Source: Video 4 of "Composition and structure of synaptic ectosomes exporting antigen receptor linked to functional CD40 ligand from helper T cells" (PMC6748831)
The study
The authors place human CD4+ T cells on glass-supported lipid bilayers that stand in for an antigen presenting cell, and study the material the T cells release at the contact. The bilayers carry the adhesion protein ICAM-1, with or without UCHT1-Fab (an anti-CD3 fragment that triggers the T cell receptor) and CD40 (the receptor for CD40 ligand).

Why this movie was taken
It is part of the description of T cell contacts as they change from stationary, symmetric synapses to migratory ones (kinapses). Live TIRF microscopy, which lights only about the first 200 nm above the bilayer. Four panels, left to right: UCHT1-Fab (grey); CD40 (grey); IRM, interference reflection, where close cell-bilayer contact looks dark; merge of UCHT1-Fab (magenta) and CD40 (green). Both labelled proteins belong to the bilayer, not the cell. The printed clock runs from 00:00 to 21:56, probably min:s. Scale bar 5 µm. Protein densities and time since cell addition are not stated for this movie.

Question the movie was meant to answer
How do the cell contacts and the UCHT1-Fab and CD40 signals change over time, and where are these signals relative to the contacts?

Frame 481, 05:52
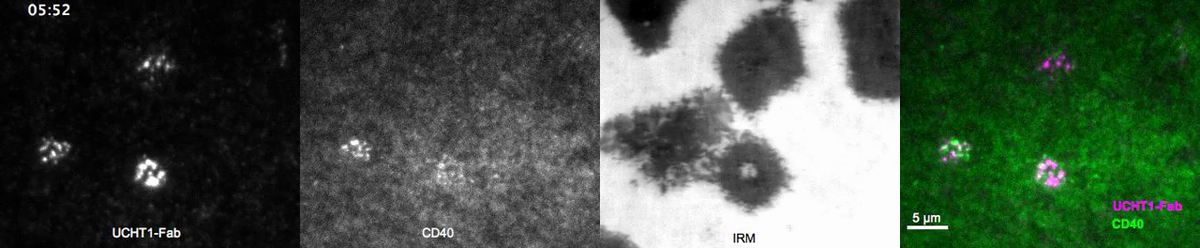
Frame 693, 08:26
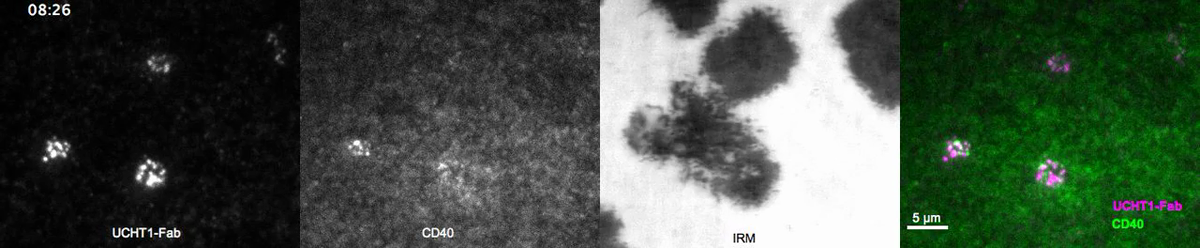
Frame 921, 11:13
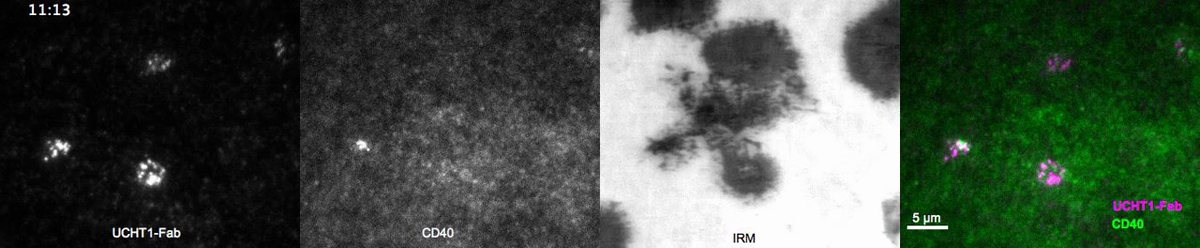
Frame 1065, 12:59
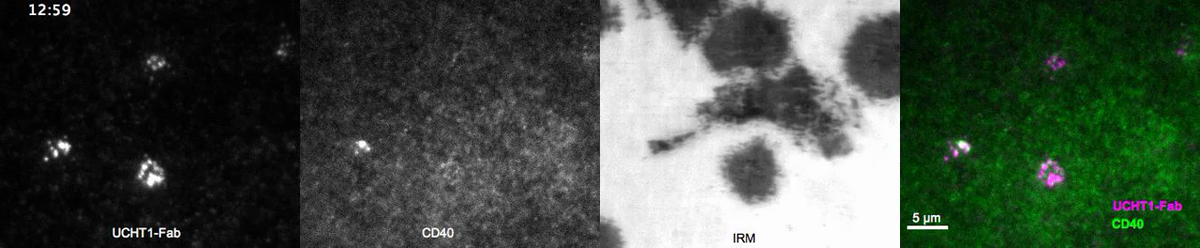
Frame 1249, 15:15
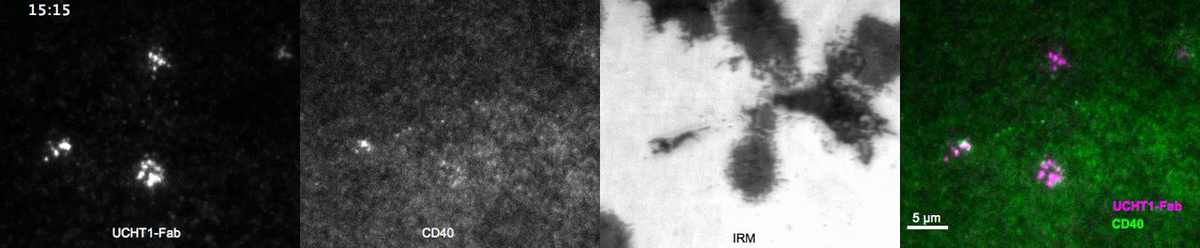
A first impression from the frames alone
The abandoned patch becomes ordered along the tail axis: shared CD40/Fab spot toward the departed cell, CD40-free Fab puncta at the far end. Seen: a roundish cluster of neighbouring Fab-rich and CD40-rich puncta (05:52) becomes an elongated row collinear with the tail by 11:13 and stays so to 21:56. One bright spot carrying both labels sits at the end facing the cell body, and Fab without visible CD40 trails outward. The background predicts deposition of both molecules, not a front-to-back order within the deposit. Inference: tail tension or late inward flow may sort CD40 ligand-bearing membrane toward the retreating body, or CD40 ligand vesicles may be released last, so that the deposit records release order.

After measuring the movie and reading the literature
CD40 lopsidedness predates departure, then sharpens
In the one T cell seen to leave its patch, the CD40-rich end of the deposit faces the way the cell left, but that lopsidedness was already there under the cell and leaving only sharpened it, so one case cannot say whether it is a rule or chance.

What limits this comes first: one cell leaves its patch in this movie, I saw no departure in the sampled frames of the other two, and no movie labels CD40L while a cell departs. Cause cannot be tested here.

In that one cell the end picture is largely as described. The Fab patch changes from round to a narrow row (axis ratio 1.13 to 2.80) lying within about ten degrees of the IRM remnant. It narrows but does not lengthen. A spot with both labels faces the departed cell. Of the three axial puncta only the farthest is CD40-poor; the middle one has clear CD40, and another CD40-poor punctum lies to the side.

The order is older than the tail. With local background removed, the CD40 centre lies 0.34-0.54 um ahead of the Fab centre in every one of ten windows from frame 61 to the end, with the same sign under all 27 threshold and clipping settings. The far punctum was CD40-poor while still covered and hardly moved; its neighbours moved in and merged.

Departure is not without effect. Between frames 541 and 691, as the contact shifts away, CD40 per Fab in the far third falls from about 0.4-0.5 to about 0.2 while the near third holds, so the contrast rises from about two-fold to three- to five-fold. That fits CD40-bearing puncta being pulled inward past a stationary CD40-poor one, and is part of what the first reader proposed. Yet the earliest window already had a 2.5-fold contrast, the centre offset did not grow, and the punctum-level order passes an uncorrected 0.05 in only 4 of 10 windows. Nothing supports CD40L being released last.

Lopsided patches are not special to leaving cells: 2 of 3 cells in Video 3 hold offsets of over 1 um for minutes without departure, and the central cell here has an offset that wanders. The paper reports dragged ectosomes and vesicles with TCR only, CD40L only or both, which together predict an uneven row. Its single still kinapse with CD40 shows, by eye, CD40 mainly in the far patch, against a rule. Deposits in Figs 6 and 7 come from cells removed by cold buffer and have no exit direction.

What remains new is small: one live example where imbalance comes first and departure sharpens it. The offset turned toward the later exit at about the time the contact began to shift; following that vector in some thirty departures would show whether it foretells the exit or is chance.

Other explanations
1) Departure actively sorts CD40L-bearing membrane from Fab (tail tension or flow), as the first reader proposed. FOR: far-third CD40/Fab halves during departure; the double-labelled spot moves about 0.6 um toward the body. AGAINST: centroid offset does not grow; the moved middle punctum is Fab-rich; the far punctum never had much CD40; a gradient was there at frame 61. About 0.15.
2) CD40L released last. FOR: in Video 3 CD40 builds up later than Fab. AGAINST: both labels are in the patch by frame 151, long before departure; no release was observed. About 0.05.
3) CD40-rich side foretells the exit side. FOR: 1 of 1, offset at 42-34 deg by frames 313-421. AGAINST: offset of the central synapse drifts (170, 163, 138, near zero, 41, 71, 92 deg); 2 of 3 Video 3 cells hold offsets and do not leave; in the paper's still +CD40 kinapse the CD40 is mainly in the far patch. About 0.06.
4) Artefact. FOR: Fab display near saturation, 8-bit video, falling CD40. AGAINST: sign survives 27 settings, local shift within 1 px. About 0.04.

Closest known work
Nearest opened: PMC6748831 (source), same system: dragged ectosome trails, CD40L left in them, TCR/CD40L segregation. What is left as new: one live example in which the Fab/CD40 imbalance precedes departure and is sharpened during it. PMC9203538 (passages read): CD40L 'synaptic stamps' on beads; no kinapse deposit found. PMC5775504 (passages read): UCHT1 trails of TCR-rich microvesicles from kinapses; no CD40 in the passages read. PMC3949170 (Choudhuri 2014): not available, not read. PMC7614748, PMC5638602: abstract openings only.

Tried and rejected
Centroids with one background level inflated early offsets; replaced by local background. First run of the threshold test printed nothing and was rerun on a crop. Chromatic shift rejected. Offsets of the top and edge cells not used: too few CD40 pixels early. My own first reading, that departure changes nothing, was dropped after a check showed the far third losing CD40 relative to Fab.

